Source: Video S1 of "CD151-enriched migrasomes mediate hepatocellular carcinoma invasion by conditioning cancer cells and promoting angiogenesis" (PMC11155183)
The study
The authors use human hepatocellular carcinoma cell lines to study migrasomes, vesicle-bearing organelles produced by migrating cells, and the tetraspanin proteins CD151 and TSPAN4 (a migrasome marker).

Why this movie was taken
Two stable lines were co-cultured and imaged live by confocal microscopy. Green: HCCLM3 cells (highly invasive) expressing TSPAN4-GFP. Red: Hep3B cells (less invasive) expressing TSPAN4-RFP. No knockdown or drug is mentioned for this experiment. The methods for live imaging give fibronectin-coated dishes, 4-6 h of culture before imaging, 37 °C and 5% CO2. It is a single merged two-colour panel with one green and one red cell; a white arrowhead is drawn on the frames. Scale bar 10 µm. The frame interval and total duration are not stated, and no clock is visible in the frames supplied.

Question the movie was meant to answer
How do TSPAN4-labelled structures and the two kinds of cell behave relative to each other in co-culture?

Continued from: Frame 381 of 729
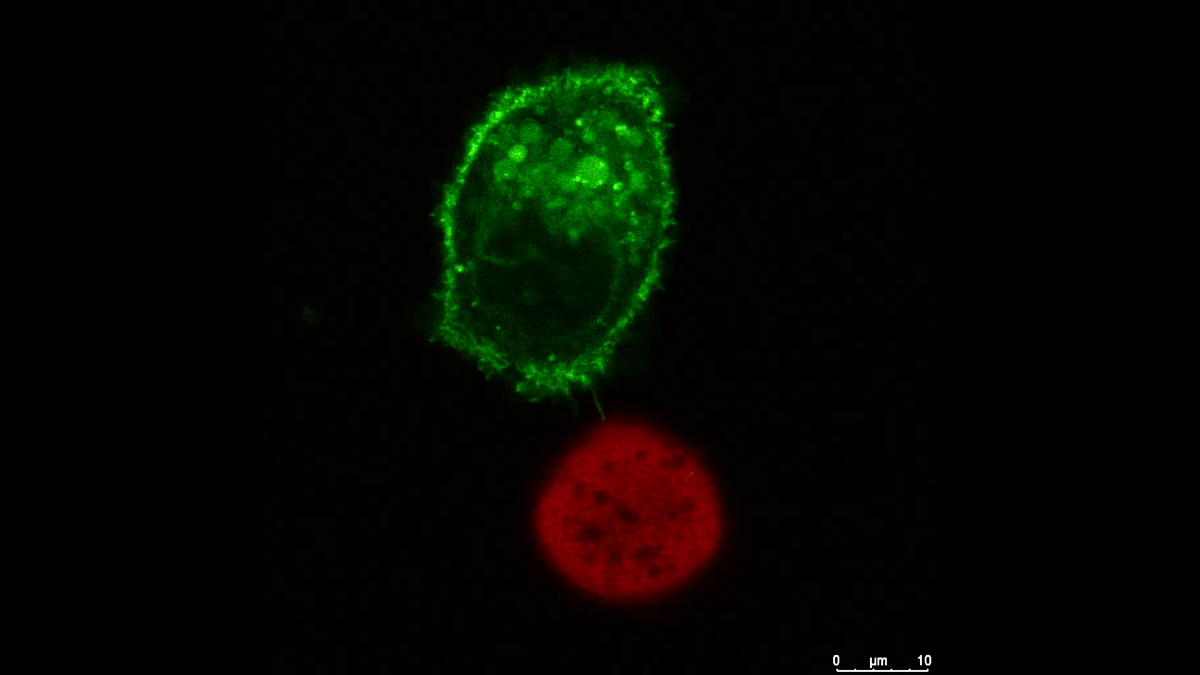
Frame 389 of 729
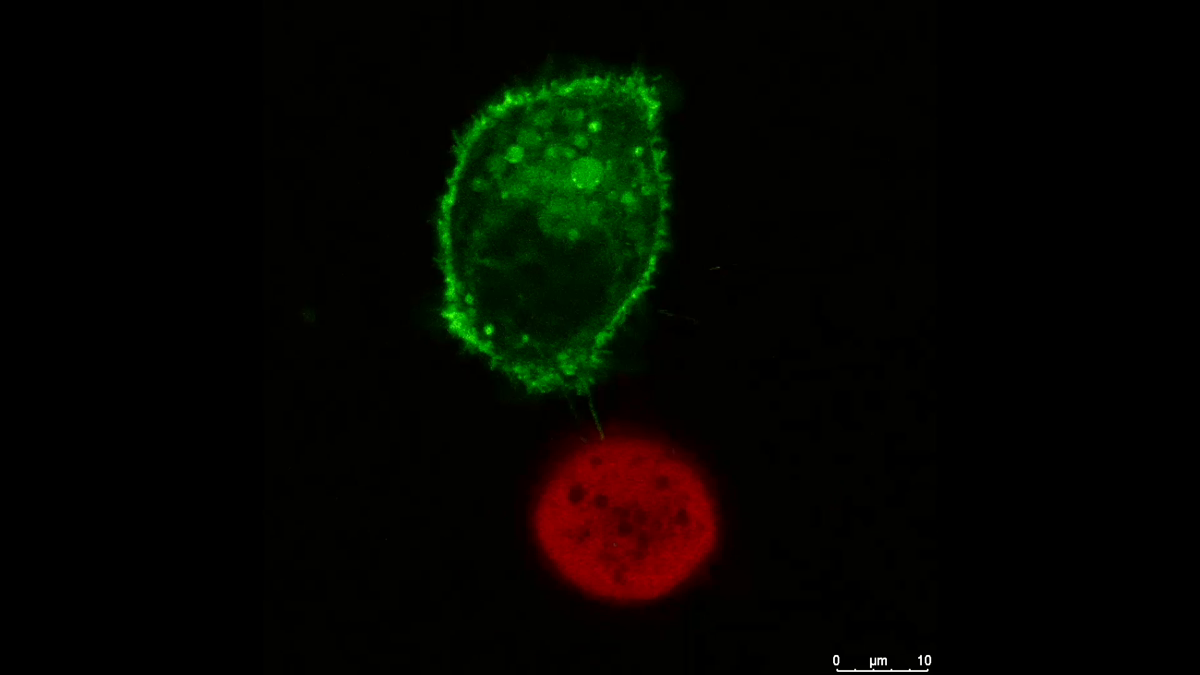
The tether looks longer as the gap between the cells opens, and its tip stays on the Hep3B edge. The visible shaft goes from about 3.5 to 5 µm and remains nearly straight, while the facing Hep3B edge recedes about 1.5 µm and its far edge holds. All of this comes in a single step in which both cells' interiors change together, so a different optical section of a rounded Hep3B cell explains it at least as well as rounding plus HCCLM3 membrane feeding into the tether. A tip that stays with that edge at another depth still suits attachment to Hep3B better than to fibronectin. The fainter neighbouring process may touch too: a short TSPAN4 fragment lies at the Hep3B edge in line with it, as if only its middle were out of focus.

Two thin fragments appear off the HCCLM3 flank, the longer about 4 µm, with no visible link to the cell. They could be parts of long filopodia crossing focus, shed fibres or drifting material.

Inside HCCLM3, the largest TSPAN4 vesicle stays put with small puncta on its rim. Puncta elsewhere are rearranged and the nuclear fold fades, so individual routes cannot be followed. A deep GFP punctum is again visible in the Hep3B cell, without a link to either process.

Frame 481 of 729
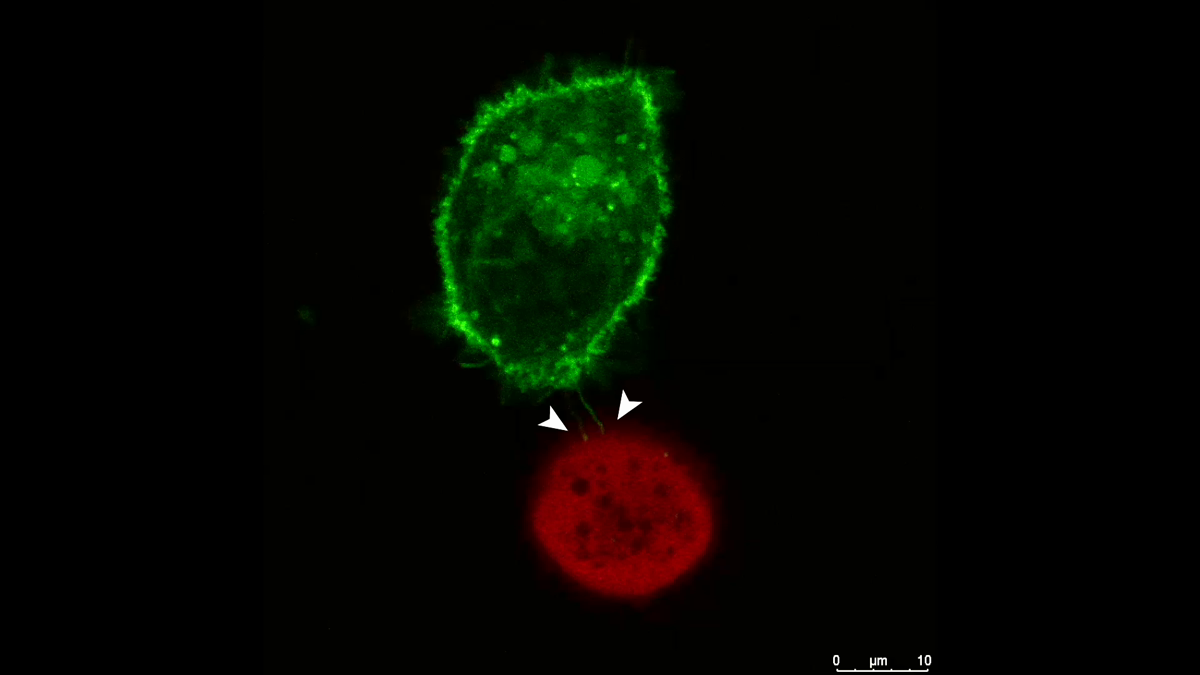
The HCCLM3 cell now appears to hold its neighbour through two processes. The fainter one becomes traceable to the Hep3B edge about 1.5-2 µm from the first tether's tip, though its middle stays faint, so it may have come into focus rather than grown. The original tether keeps its contact and a span of roughly 5 µm, but bends again as tension eases.

Both processes gain small bright TSPAN4 tips, first on the original tether and then on the second, where the signal persists; the added arrowheads point to these endings. TSPAN4-rich membrane may be gathering at the contacts as early migrasome-like swellings, although the tips are only about 0.5 µm across and neither is seen to separate.

As the first tip dims, a GFP punctum that had just appeared faintly on the Hep3B rim brightens and lies about 0.7 µm farther in. It is some 7 µm from that tip with no traceable path, so the timing is suggestive but release is not shown. Another weak punctum deep in the Hep3B cell recurs within about 1 µm in most views, so that cell holds at least one lasting GFP-positive object whose source was not seen.

Elsewhere, a curved filopodium lengthens from the HCCLM3 flank, while a bright vesicle stays parked beneath that cortex.

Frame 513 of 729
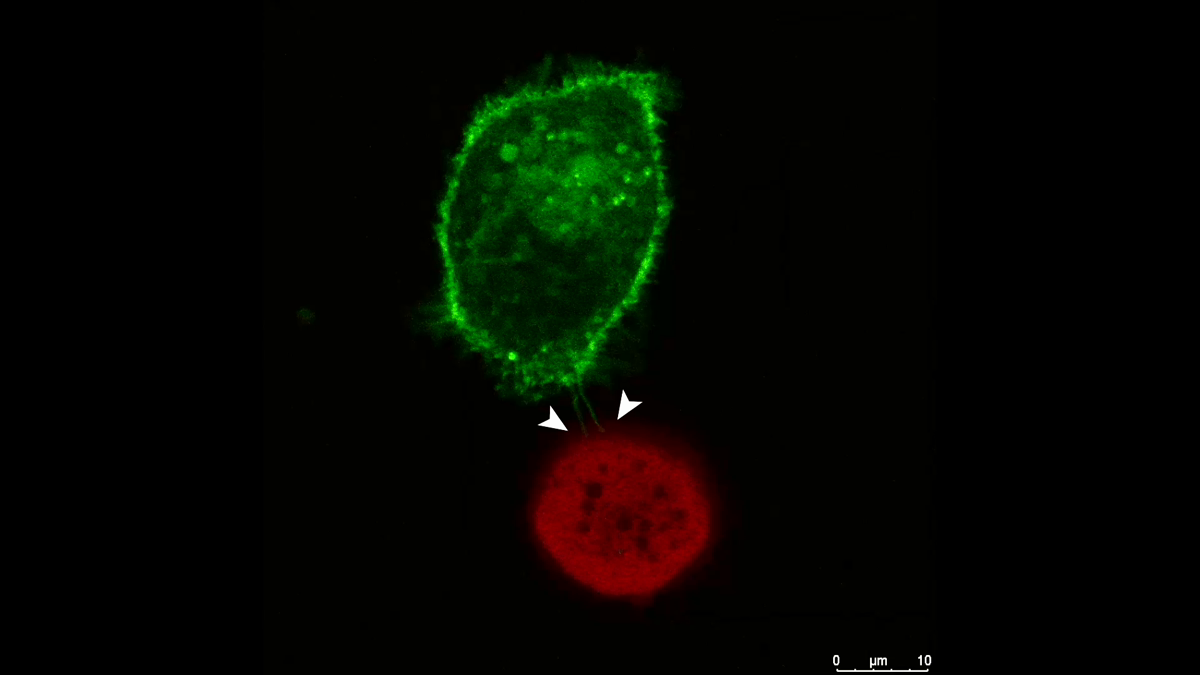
The HCCLM3 cell keeps both processes at the Hep3B edge, and the second now shows as a continuous shaft about 5 µm long. That supports the idea that it came into focus rather than grew out. The two arise close together on one patch of cortex and spread to tips about 2 µm apart, so they may share an actin-rich root or have separated from one adhesion.

The TSPAN4-bright tip on the second process persists for part of the interval, then dims without visibly detaching. This weakens my suggestion of an early migrasome; a tip crossing the focal plane fits better. The punctum at the Hep3B margin shifts about 0.6 µm, to roughly 1 µm inside the edge, and is then lost from view. It could have been drawn in or drifted along the surface out of focus. The deep Hep3B punctum remains.

Inside HCCLM3, the bright vesicle I called parked shifts about 2.5 µm along the cortex toward the contact side, as motor-driven endosome transport could produce, although too few views exist to judge its speed. It is still far from the tether bases, so delivery to them is not shown. The curved flank filopodium is lost, by retraction or focus change.

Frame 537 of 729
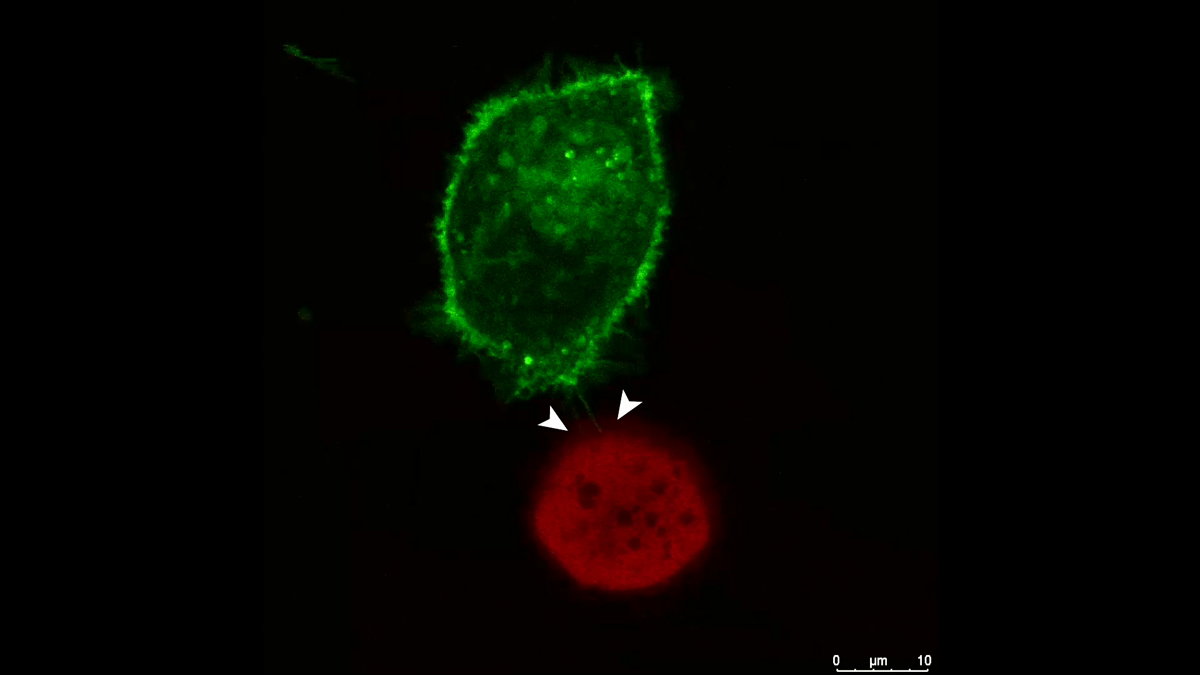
The HCCLM3 cell keeps one clear connection to the Hep3B cell: a nearly straight, roughly 5 µm process still ends at the Hep3B edge. The second process dims until little more than its base and a faint trace near the edge are visible. It may have retracted or left focus; no recoiling end or shed fragment is visible to show that it broke. Neither process forms a migrasome-like swelling, and the Hep3B margin shows no clear TSPAN4-GFP punctum.

The bright TSPAN4 vesicle beneath the HCCLM3 cortex moves about 1.8 µm farther toward the tether side. Its continued direction over successive views supports cytoskeleton-guided transport, but it remains about 5 µm from the tether bases.

Near the nucleus, a small bright punctum appears and persists, while the largest vesicle fades and flank spikes sharpen, indicating a focus change. A TSPAN4-bearing strand about 8 µm long also appears well away from the cell, perhaps a shed fibre or another cell's process; its origin is untraceable.

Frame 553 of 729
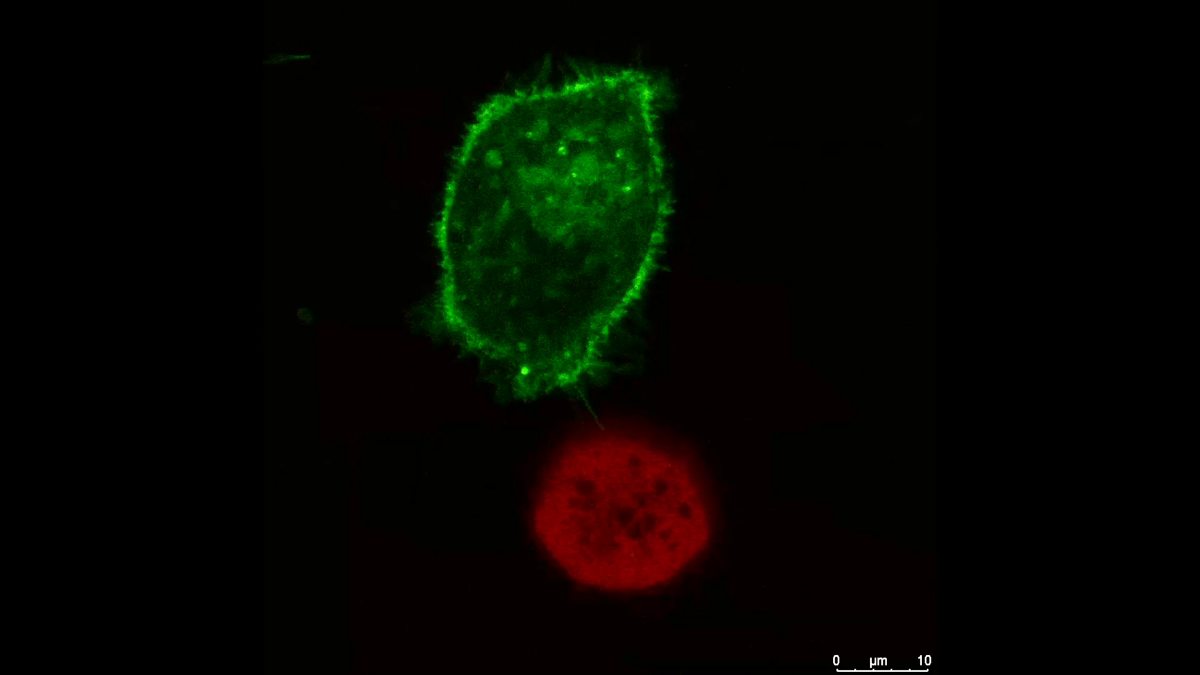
The HCCLM3 cell is down to one clearly visible connection. The first tether still ends at the Hep3B edge, straight and about 5-6 µm long, so its anchor holds under probable mild tension. The second process is reduced to a barely detectable trace, by retraction or loss of focus. TSPAN4 forms no swelling on the tether, and only specks near the detection limit lie over the Hep3B cell.

The bright TSPAN4 vesicle moves about 1.2 µm farther, now toward the spiky margin rather than the tether base, which stays about 5 µm away. This weakens the idea of delivery to the tether.

The distant TSPAN4-bearing strand swings and shifts by several micrometres while the HCCLM3 body stays put, suggesting a loose, shed fibre more than an anchored process. Puncta near the nucleus and gaps in the Hep3B cell also rearrange, through vesicle movement, focus change or both.

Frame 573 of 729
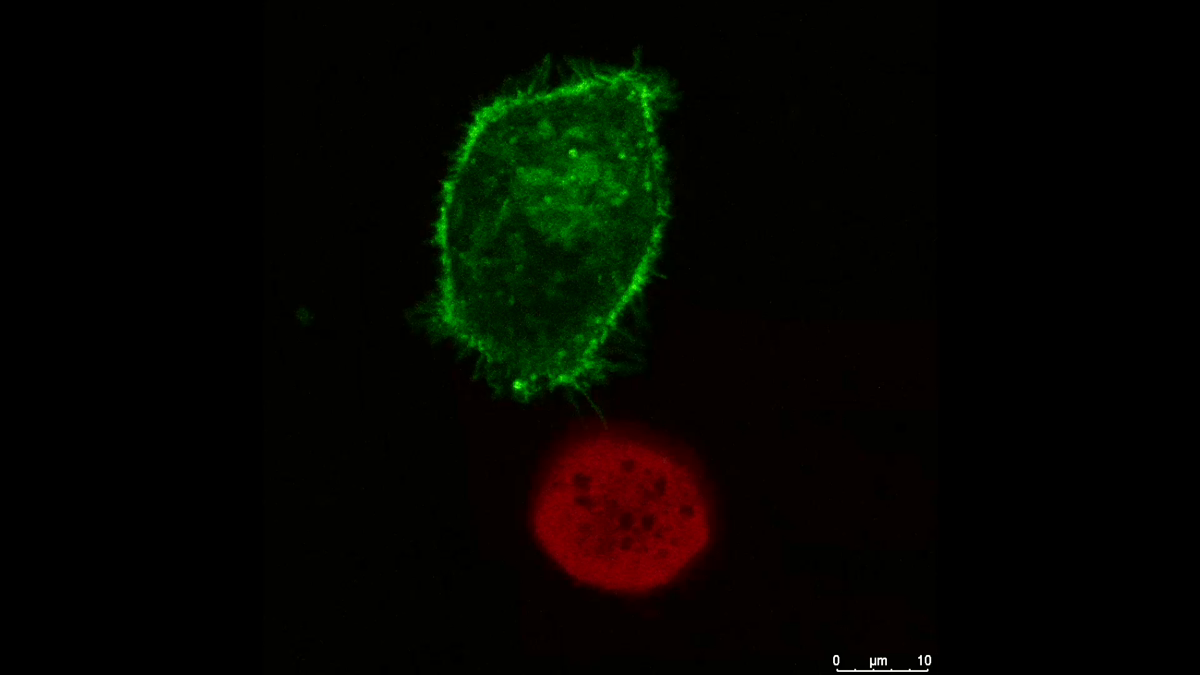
The HCCLM3 cell carries its bright TSPAN4 vesicle out to the spiky margin, about 1.8 µm farther on and now 6-7 µm from the tether base. That further weakens the idea that the vesicle supplies the tether and suits outward endosomal transport toward the membrane. Its signal becomes less compact as it meets the bright edge, so it may be docking, but neither fusion nor release is visible.

The first tether keeps its tip on the Hep3B edge while the shaft regains a gentle curve, suggesting slightly lower tension. A faint process shows again beside its base. If this is the second process, it had at least partly left focus rather than been wholly lost.

A faint GFP punctum is again detectable about 1 µm inside the Hep3B margin, within about half a micrometre of where the margin punctum dropped out around frame 507. It may be the same object returning to focus, but the gap leaves its identity open, and no path from either process is visible.

The loose strand disappears, supporting drifting material. Sharper flank spikes, a lost large vesicle and altered Hep3B gaps together point to a focus shift. No migrasome forms on either process.

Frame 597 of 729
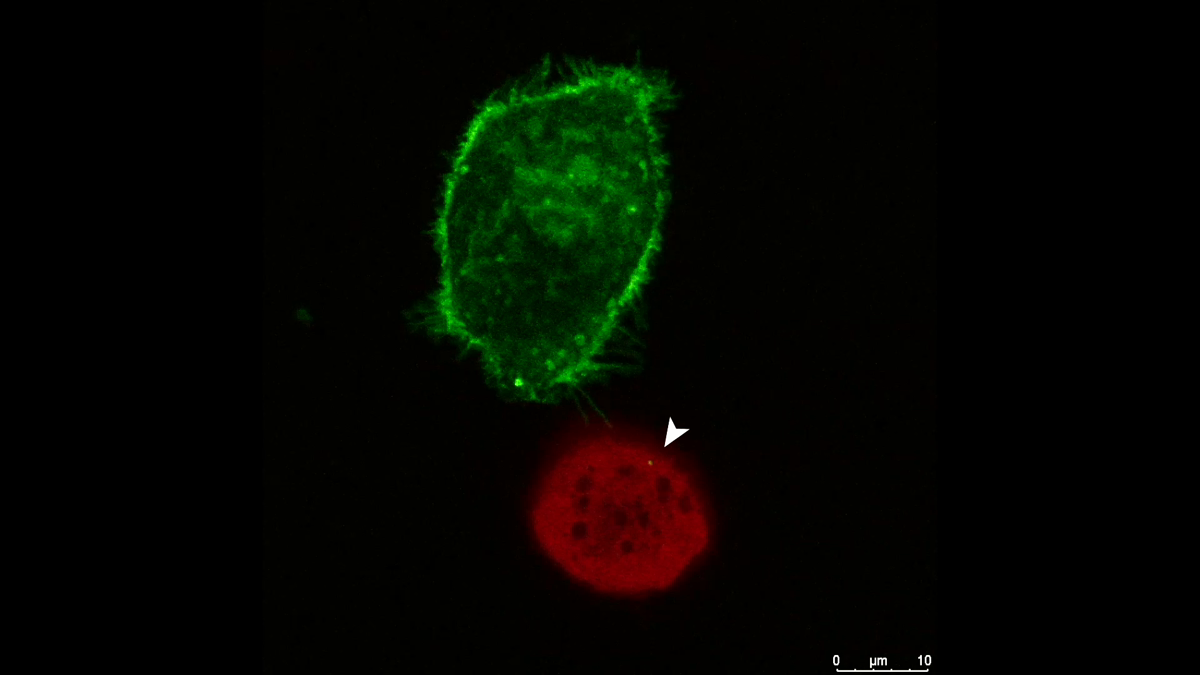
The Hep3B cell now carries the best candidate so far for TSPAN4-GFP membrane acquired from its neighbour. The punctum faintly visible just inside its margin brightens strongly to a compact spot about 0.4-0.5 µm across and lies 1.5-2 µm inside the edge, shifting about 1 µm between views; the arrowhead points to it. It is probably the margin punctum first seen around frames 463-500 and then lost, because the sites nearly coincide. If so, it entered view at the rim and has since moved inward by a micrometre or more. That would fit uptake of an HCCLM3 fragment into an early endosome, though a particle adhering to the curved Hep3B surface could give the same path as focus shifts. It lies about 6 µm from the tether tip with no traced path, so a tether origin is unproven, and a bright Hep3B vesicle with crosstalk remains possible.

The HCCLM3 cell keeps the first tether attached, without visible breakage or swelling. The second process sharpens again beside it, supporting focus loss over disappearance. The bright vesicle at the spiky margin stays compact, so it has not obviously fused. Other round TSPAN4 vesicles become clearer near the tether bases, through arrival or focus change.

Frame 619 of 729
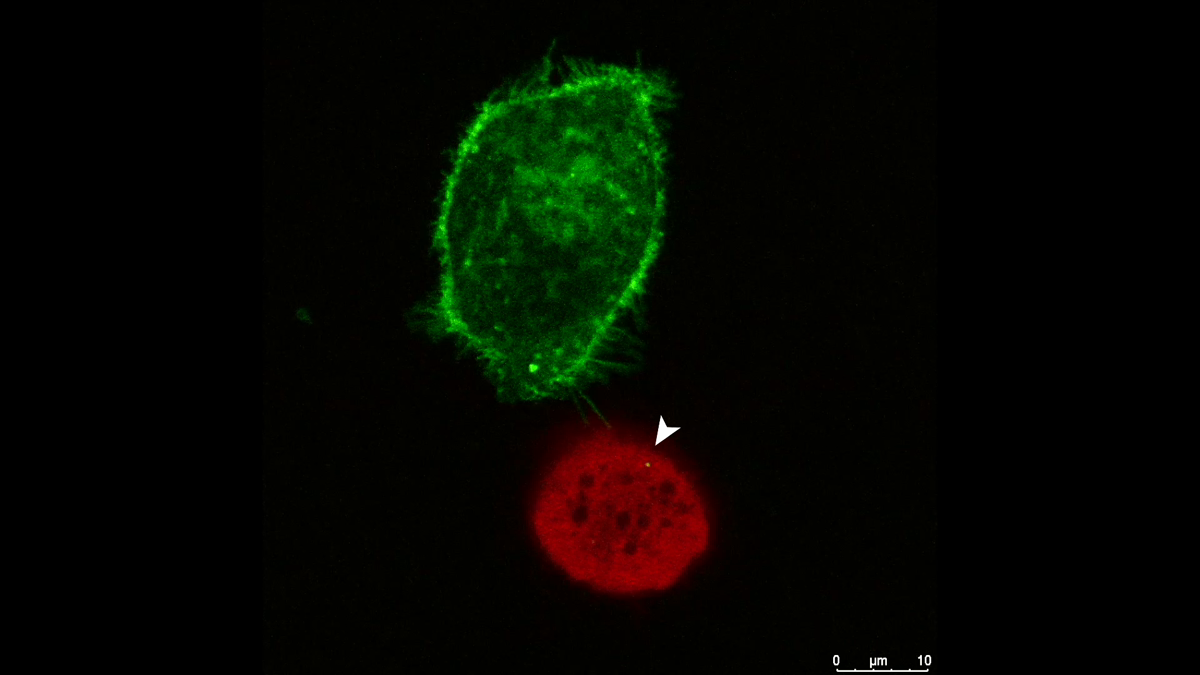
The Hep3B cell keeps its candidate TSPAN4-GFP punctum, which brightens again, stays compact and lies about 2 µm inside the edge, moving only about 0.3 µm. Several dark gaps around it rearrange meanwhile. Such confined movement would suit either an early endosome held in the cortical cytoskeleton or a particle stuck to the cell surface. No trail links it to the tether, so uptake and origin remain unproven. A second, fainter punctum shows deeper in the cell. Weak deep puncta have recurred since the start, so some of this GFP signal may predate the contacts seen here.

The HCCLM3 cell draws its bright TSPAN4 vesicle about 2.4 µm back inward from the spiky margin. This argues against stable docking or fusion there and suits bidirectional motor-driven transport. The tether still reaches the Hep3B edge and the second process remains fainter. The round vesicles near their bases lose clarity, favouring focus change over the arrival suggested earlier, while a longer filopodium appears at the cell's opposite end.

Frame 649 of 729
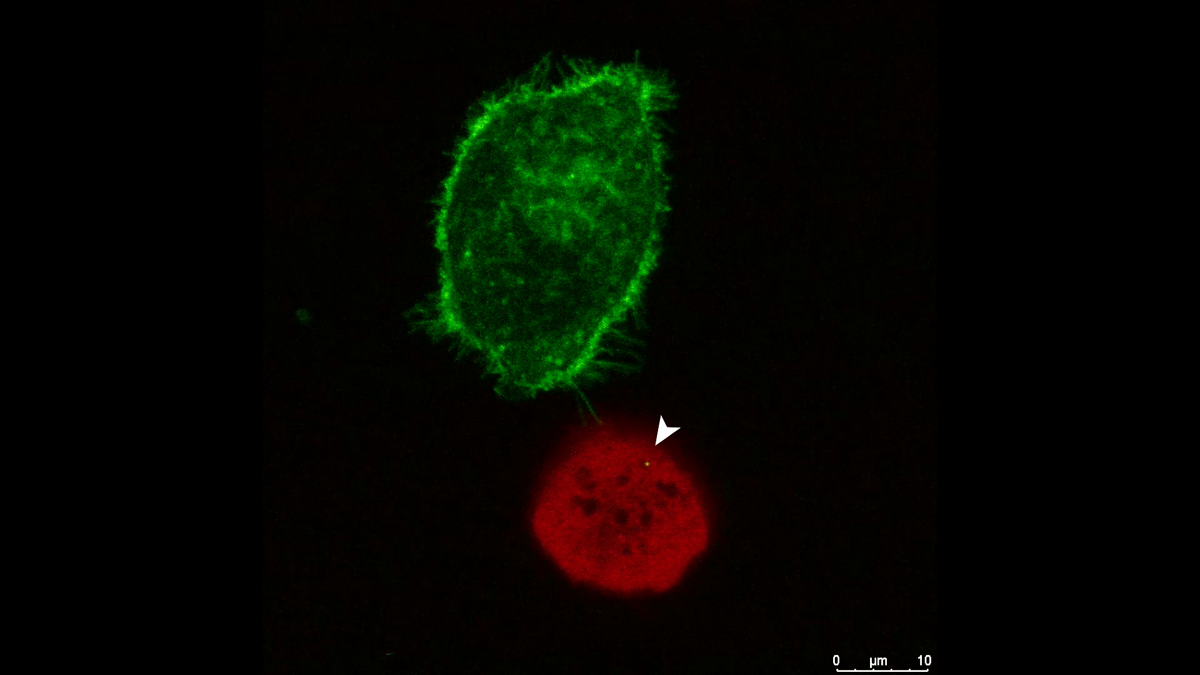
The Hep3B cell still holds the candidate TSPAN4-GFP punctum about 2 µm inside its edge. The punctum wanders only 0.3-0.4 µm and returns to nearly where it began, with no net travel inward. Such confinement suggests something tethered, either an early endosome caught in cortical actin or an HCCLM3 particle stuck to the Hep3B surface, and argues against active transport toward lysosomes in this interval. The fainter, deeper punctum is lost from view, as deep ones have been before.

The HCCLM3 cell moves what is probably the same bright TSPAN4 vesicle about 2 µm toward the tether side, to some 4 µm from the tether base, after which it is no longer seen. A vesicle by the opposite flank disappears at the same time, so focus loss is likelier than fusion. The tether stays about 5 µm long while its tip slips roughly 1 µm along the Hep3B edge, again fitting a mobile adhesion. The second process remains beside it, and no migrasome forms on either.

